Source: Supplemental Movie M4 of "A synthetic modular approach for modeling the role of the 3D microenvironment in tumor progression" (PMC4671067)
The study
The authors grow WM239A human metastatic melanoma cells on or inside synthetic PEG hydrogels that carry an adhesive peptide (CRGDS) and crosslinks that cell proteases (MMPs) can cut. They compare cells cultured alone with cells cocultured, without direct contact, with primary human dermal fibroblasts (hDFs).

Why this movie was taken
It shows single WM239A cells in a PEG hydrogel, cocultured with hDFs from immediately after encapsulation; a separate movie shows cells cultured alone. The image is a single grey-scale panel that looks like fluorescence. The paper says WM239A cells were transfected with MCAM:GFP, so the bright signal is probably that label, but this is not stated for this movie. A diagonal line is drawn across the upper left, with the corner beyond it labelled hDFs. The printed clock runs from 0 to 72 hr over 73 frames, so about 1 h per frame. The length of the scale bar is not given.

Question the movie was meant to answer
What shape do single melanoma cells in the hydrogel have, and how do they behave, over three days of coculture with fibroblasts?

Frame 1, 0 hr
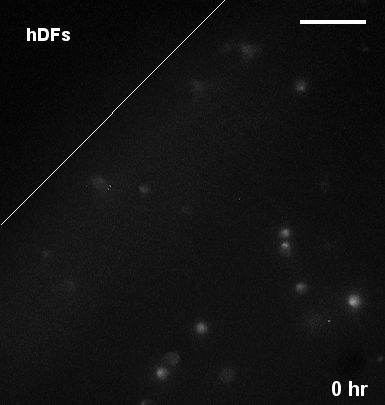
WM239A melanoma cells sit singly inside a PEG gel that gives them two things to work with: CRGDS peptides that their integrins can grip, and crosslinks that MMPs can cut. The mesh of such gels is normally far finer than a cell, so a cell must cleave its surroundings to elongate or crawl, unless it can squeeze through defects. The dermal fibroblasts beyond the marked boundary do not touch the melanoma cells. Any influence would have to come through soluble signals, such as growth factors or proteases, or through changes to the shared matrix. The experiment asks whether melanoma cells in this company stay round or spread and move.

At the start, the tumor cells are rounded and show no clear protrusions, as expected for cells just detached and encapsulated, before they have built adhesions or opened space. Most are isolated; a few lie in close pairs, perhaps by chance or from a recent division. Faint, blurred cells probably lie at other depths, though label level may also vary. If the label is MCAM:GFP, the bright cap on one paired cell could mean uneven MCAM distribution, but one frame cannot establish polarity. No fibroblasts are visible, probably because they are unlabelled.

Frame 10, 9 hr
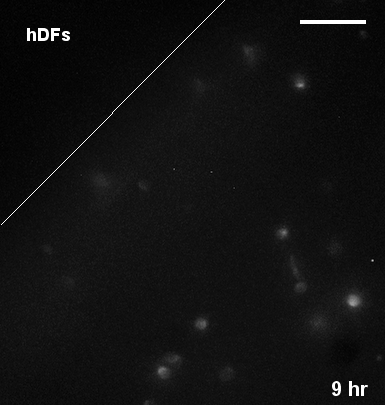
One melanoma cell has broken out of the round state and moved: the lower member of the close pair. It stays rounded beside its partner for about four hours, then by 6 hr extends a thin process away from it. By 8 hr the cell body has followed, and the cell is now a slender spindle reaching the next round cell, though overlap in depth could mimic contact. A process probably opens the way by cutting crosslinks with MMPs, and the body is then drawn after it. In this kind of gel, WM239A cells are known to crawl either rounded or elongated, by proteolysis plus contraction of the cell cortex (PMC3857815), so the long shape alone does not prove a strongly adhesive, fibroblast-like crawl.

The cap seen at 0 hr spreads out by 1–2 hr, but a bright patch is back on the partner side by 6 hr, opposite the process. If the label is MCAM:GFP, that fits a rear: GFP-MCAM in these cells gathers at a trailing, uropod-like structure (PMC3857815). One brief episode is weak evidence, and the patch is no longer clear by 9 hr.

The cell heads away from the fibroblast side, so this one track gives no sign of attraction to hDFs. Its partner and most other sharply focused cells remain round and nearly in place, so readiness to invade differs between cells.

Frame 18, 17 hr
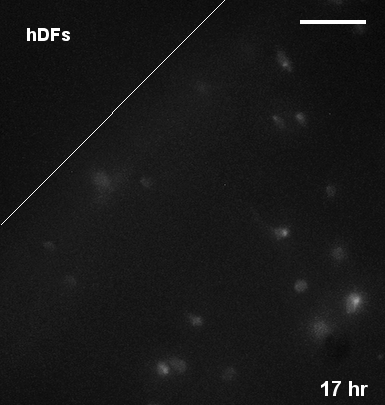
Melanoma cells are now becoming motile in a second site, and one has probably divided. Near the fibroblast side, a blurred cell moves deeper into the melanoma region between 10 and 13 hr. By 14 hr two similar bodies lie side by side where it was, and by 16 hr they have separated. Division fits best, although a second cell emerging from another depth could look the same. The possible daughters drift on together, away from the fibroblasts, while a neighbouring cell elongates and moves the opposite way, so these tracks share no obvious fibroblast-directed cue.

The earlier spindle also gives way to two bodies. At 11 hr a short body lies back toward its former partner; at 12 hr it rests against the partner, while a separate slender body appears beyond the next round cell. Either the spindle divided, or it turned back and another cell came into focus. The slender body probably travels on, passing a blurred cell by 13–15 hr and reaching the brightest cell at 16 hr, where its outline is lost; that cell looks lobed on the same side by 17 hr. The body resting against the partner leaves its place by 17 hr, when a thin tail reaches toward the fibroblast side, so it has probably slid past the partner. Many other cells stay rounded and nearly in place, so motility remains uneven, perhaps reflecting differences in adhesion, protease activity or local gel structure.

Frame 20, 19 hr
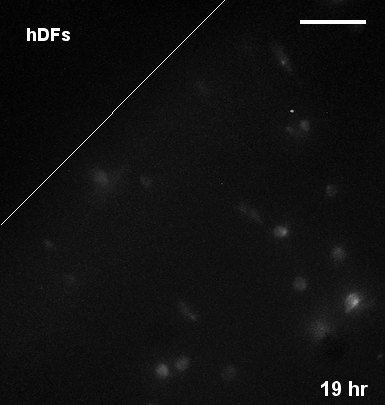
Two melanoma cells now stretch and move toward the fibroblast side. The thin tail of 17 hr has become a whole cell: by 18 hr a slender spindle lies along that path, and by 19 hr a gap separates it from the partner, now compact and round again. It is probably the body that had rested against the partner's far side, having squeezed past it with its process leading. A division of the partner could also have supplied it.

Closer to the bottom pair, a compact cell draws out into a spindle and its body shifts the same way. The uppermost spindle lengthens along a roughly similar axis without clear travel. The possible daughters, however, still drift away from the fibroblasts, with the trailing one closing the gap. This looks more like a shared axis than a shared direction, perhaps set by gel structure or strain; a soluble fibroblast cue remains unproven. Most round cells stay put. The brightest cell keeps the extra lobe it gained at 16–17 hr, which may be its own protrusion or the slender cell that reached it.

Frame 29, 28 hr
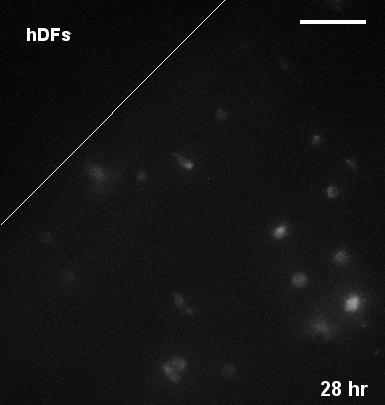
Single melanoma cells can now sustain migration. The spindle that left its round partner travels toward the fibroblast side throughout these nine hours, covering about six round-cell diameters at a nearly even pace, roughly two-thirds of a diameter per hour. It keeps a thin process in front, and its brightest patch stays behind the middle of the cell all the way. If the label is MCAM:GFP, this is the expected polarity: WM239A cells crawling in such gels keep GFP-MCAM at a rear, uropod-like structure, and their movement is described as needing both matrix cleavage and cortical contraction (PMC3857815). A thicker rear would also look brighter, so label enrichment is probable, not shown.

That direction is not shared. The possible daughters overlap at 20 hr, stretch out together by 25 hr, then separate; one carries on away from the fibroblasts while the other stays compact. A faint cell near the boundary also moves away from it, rounding as it comes into focus. Opposite travel by neighbours argues against one dominant fibroblast attractant.

In the bottom pair, one cell elongates against its partner from 25 hr, and by 28 hr the cluster has three lobes: division or a lobed, spreading cell. From 20 hr a faint body leaves the far side of the brightest cell, perhaps the slender cell that had reached it. The brightest cell keeps a short process of its own through 26 hr and withdraws it by 28 hr, so protrusion need not lead to travel.

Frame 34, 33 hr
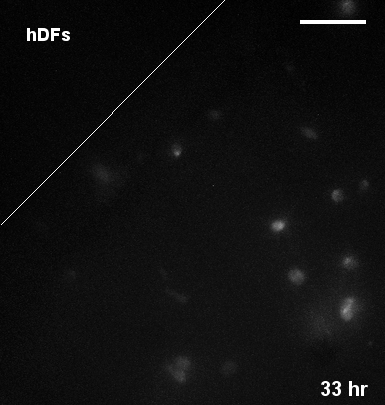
Migration in these melanoma cells is intermittent. The cell that had travelled steadily toward the fibroblast side advances only about one more round-cell diameter in five hours, draws in its leading process and is nearly round by 33 hr. Its bright patch stays on the trailing side as it slows, so its polarity has not yet reversed. It may have lost front adhesions or met gel it had not yet cleaved, though a process turned out of focus would look shorter.

The possible daughters now part in opposite directions. One keeps moving away from the fibroblasts while shortening; the other, compact until about 31 hr, then stretches and shifts toward them. This again argues against one dominant attractant.

The brightest cell lengthens again from 30 hr and stays two-lobed at 33 hr, outlasting its earlier short process. It is either spreading or a doublet from division. Above the bottom cluster, the spindle becomes a compact body with a small tail by 29 hr, and by 31 hr two faint bodies lie clearly apart. It may have divided, or two cells that overlapped may have parted; the faintness suggests some loss of focus as well. The bottom cluster stays together, and several round cells shift only slightly.

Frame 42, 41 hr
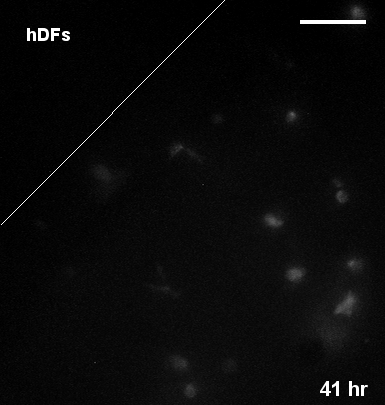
The melanoma cells keep changing course, and pauses can end. A cell that is probably the paused migrant rounds up at 35–36 hr, edges back away from the fibroblasts, widens at 39 hr, and by 40–41 hr shows a bright arm and a dimmer arm meeting at a kink. The dimmer arm points away from the fibroblasts, roughly back along the earlier route. This could be one cell repolarizing into a path it had cleared, but rounding followed by a two-armed shape also fits a division, or a second cell coming out of overlap.

The possible daughter that had stretched toward the fibroblast side keeps moving that way and rounds up. The other, if identity holds, has reversed: a faint cell approaches a round neighbour, overlaps it near 38 hr and emerges past it. A reversal within a single track suggests that local gel structure or internal polarity outweighs any steady fibroblast cue.

The bottom cluster resolves into two bodies by 36 hr, and the lower one moves off, so cell–cell contact there is not lasting. Its earlier third lobe was therefore probably part of a spreading cell, unless one body still hides another. The brightest cell becomes broad and pointed by 40 hr, favouring one spreading cell over a doublet. The long-static partner also turns oblong, while other round cells change little.

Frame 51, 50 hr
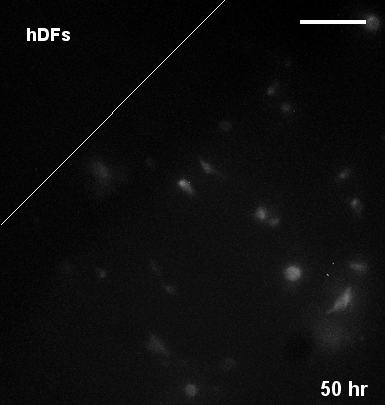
The melanoma cells are probably proliferating as well as migrating: at four sites, what looked like one cell becomes two bodies. The two arms of the former migrant come apart at 42 hr. The long-static partner turns two-lobed from about 42 hr, and its two bodies have moved one cell diameter apart, still touching, by 50 hr. The possible daughter that had moved toward the fibroblasts elongates at 47–48 hr, then gives way to two smaller, separate bodies. If both splits in that lineage are divisions, they lie about 34 h apart, a plausible cell cycle. Without a nuclear or mitotic marker, cells parting from overlap could look the same.

Of the two cells at the migrant's site, the brighter travels about two cell diameters, then from 47 hr extends a tapered process away from the fibroblasts and edges that way, with its bright patch at the opposite, rear end. The other stays a faint spindle. Lower down, a compact cell leaves the faint spindle at 43 hr and covers over three diameters toward the fibroblasts while staying compact. Direction remains mixed, and a long shape is not needed for travel.

Spreading also need not mean travel: the cell that had been brightest narrows into a long spindle almost in place, while its round neighbour stays round and grows brighter. The upper cell of the bottom pair elongates and shifts by 46 hr, then stalls.

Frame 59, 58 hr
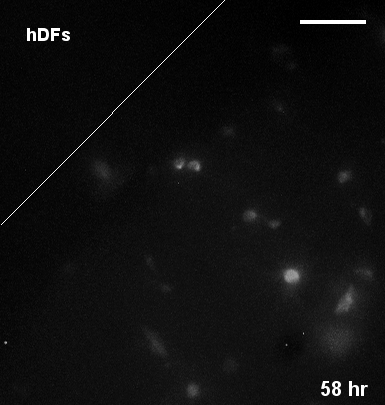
The melanoma cells show that migration and rounding can go together. The migrant beside the faint spindle withdraws its tapered process by 53 hr, becomes compact, turns toward the fibroblasts and still moves about one to two cell diameters. The process had pointed the way the cell was edging, so it was probably an abandoned front. The spindle rounds by 54 hr and shifts toward it, leaving them almost touching at 58 hr. WM239A cells are known to crawl rounded in such gels, by proteolysis and cortical contraction (PMC3857815), which fits. The meeting may be chance; it does not prove mutual attraction.

The long-static partner's two bodies separate from about 53 hr, confirming two cells but not settling division versus overlap. One of the two newest possible daughters moves about three diameters away from the other as both blur. The cell steadily approaching the fibroblasts is last seen beside another faint cell at 54 hr, so its path is lost. On the side far from the fibroblasts, a cell round until 47 hr draws out with its bright patch trailing and shifts about one diameter farther away.

The wedge-shaped cell retracts its long tip without travelling, while the upper cell of the bottom pair lengthens in place. The round neighbour of the wedge is now the brightest cell. Its total signal has risen four- to fivefold since about 16 hr while other cells faded or held steady, so it is probably gaining label, although movement in depth could contribute.

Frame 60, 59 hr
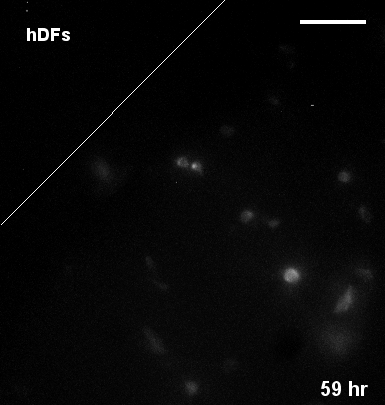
The melanoma cells make only small adjustments this hour. The two migrants that met near the fibroblast side stay rounded and almost touching, both shifting by a fraction of a cell diameter. One cell's bright spot, on its outer side at 58 hr, now faces the companion, and a faint short tail lies on the opposite side. If the label is MCAM:GFP, a patch that changes sides within an hour suggests polarity being reset, though a rolling cell would look the same. They have neither merged nor recoiled, so the meeting has no clear consequence yet.

Lower in the gel, a faint compact cell draws out into a thin streak and shifts slightly toward the fibroblast side, where another faint cell lies. This may be the start of a process, though a change in focus could produce it. The upper of the long-static partner's two bodies edges farther from the other, so their separation continues slowly.

The wedge-shaped cell keeps its form, its bright neighbour stays round, and the bottom spindle hardly moves. The background dims more than the cells, so this is not evidence of label loss.

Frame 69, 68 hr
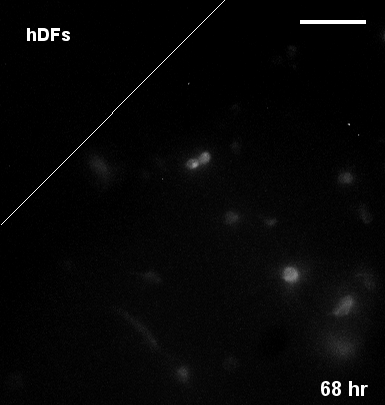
The two melanoma cells that met near the fibroblast side now hold prolonged contact, rocking around each other rather than parting. Their axis swings about a quarter turn between 61 and 65 hr, they are most tightly packed at 65–66 hr, and the axis then swings most of the way back, so that by 68 hr they lie end to end, with little net travel. A swing that reverses fits two cells jostling in a shared cavity better than a steady rotation. Weak cell–cell adhesion could also hold them, and MCAM is an adhesion molecule, but the label alone cannot show that.

Lower in the gel, the bottom spindle nearly doubles in length, mostly after 62 hr, thrusting a thin process toward the fibroblasts while its rear barely moves. The compact cell behind it had already stretched and moved about one and a half diameters the same way between 59 and 62 hr, then stopped short of the spindle, perhaps along softened gel. The faint streak also moves that way and becomes one body with a thin leading process; its companion has left focus or overlapped it.

The long-static partner's upper body speeds up after 66 hr, also toward the fibroblasts, but a faint cell nearer the boundary moves about one diameter away from it, so attraction remains unproven. The wedge-shaped cell shortens without travelling; its neighbour stays round.

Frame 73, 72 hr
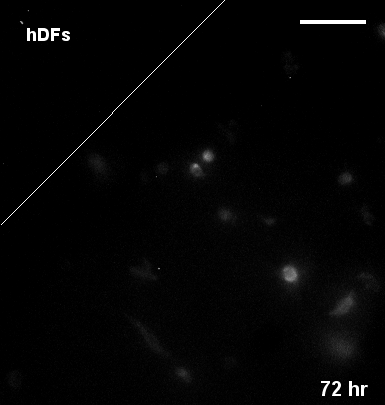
The melanoma cells end the three days still mixed in behaviour: some migrate or reshape, others stay round. The rocking pair is only loosely joined: a small gap opens at 69–70 hr, narrows at 71 hr and widens again, while their axis, having swung back until 69 hr, turns forward once more. Lasting tight adhesion is therefore unlikely, and a shared cavity fits better. The lower cell shows a bright rim around a dimmer centre, as expected if MCAM:GFP lies at the membrane, and its brightest patch shifts.

The bottom spindle pulls its tip back over about three hours, by more than a cell diameter, while its rear extends toward the compact cell behind within the first hour and then holds. Its thrust toward the fibroblasts was thus not sustained. The faint leading cell becomes forked by 71–72 hr, perhaps testing two paths, though its lost companion may have reappeared.

The long-static partner's upper body keeps moving toward the fibroblasts, leaving the two bodies about three diameters apart. The wedge lengthens again without travelling, and its neighbour remains round. Whether fibroblasts altered this mixture requires the cells-alone movie.

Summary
WM239A cells start rounded in a gel that offers integrin-binding CRGDS and MMP-cleavable crosslinks. By 6–8 hr one cell extends a process and its body follows. At 19 hr several cells are spindles, and one travels about six round-cell diameters by 28 hr, process in front and brightest patch behind, before rounding at 33 hr. From then on, migration, pausing and reshaping alternate, and some cells travel while compact. WM239A cells are known to crawl both rounded and elongated in such gels, by matrix cleavage and cortical contraction (PMC3857815). Apparent one-to-two transitions (about 12–14, 31, 42–50 hr) suggest division, but overlapping cells could look the same. Two migrants meet at 58 hr and rock around each other until 72 hr without parting. The bottom spindle nearly doubles in length by 68 hr, then retracts its tip while its rear extends. The initially brightest cell becomes a wedge with little travel; its neighbour stays mostly round but brightens four- to fivefold. The fibroblasts are not visible, so their influence cannot be followed directly.

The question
In coculture, single melanoma cells have mixed and changeable shapes: round, slender spindle, wedge, and briefly forked. Some migrate intermittently and reverse, some reshape in place, and others stay round for three days. The movie answers the descriptive question partly. Travel both toward and away from the fibroblasts gives no evidence of one dominant attractant. Blur, lost identities and one focal plane prevent reliable fractions or speeds for the population. The paper's other single-cell movie (M5), with no fibroblast region marked and so probably the cells-alone control, shows mostly rounded cells and fewer clearly elongated ones over 30 hr, though some cells there also appear to split. It is shorter, more crowded and only one field, so it is a hint, not proof, that fibroblasts promote elongation; replicates are needed.

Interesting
1. The brightest patch lies behind the cell's middle throughout the longest run (19–28 hr), fades to the centre after it stops (35 hr), and is also at the rear in cells moving at 6 and 50–55 hr. If the label is MCAM:GFP, this fits the rear, uropod-like MCAM structure reported for WM239A cells (PMC3857815). Confidence is moderate, because a thicker rear also looks brighter. Test with a second, cytosolic label and myosin II inhibition.

2. The pair that met near 58 hr stays close; its axis swings a quarter turn, swings back, and a gap opens at 69–72 hr. The cells may share a cavity they cleared, or adhere weakly. The rocking is clear, the cause uncertain. Test with fluorescent gel, MMP inhibition and MCAM knockdown.

3. Several spindles (19 hr; bottom spindle at 72 hr) lie roughly perpendicular to the fibroblast boundary, although cells travel both ways along that axis. Several round, scattered cells also shift the same way by about one diameter over 72 hr, while two cells near the wedge shift about three diameters the other way. Gel strain or deformation could guide orientation and add slow "creeping", though not the longest tracks. Confidence is low. Test with embedded beads, and by rotating or removing the fibroblast compartment.

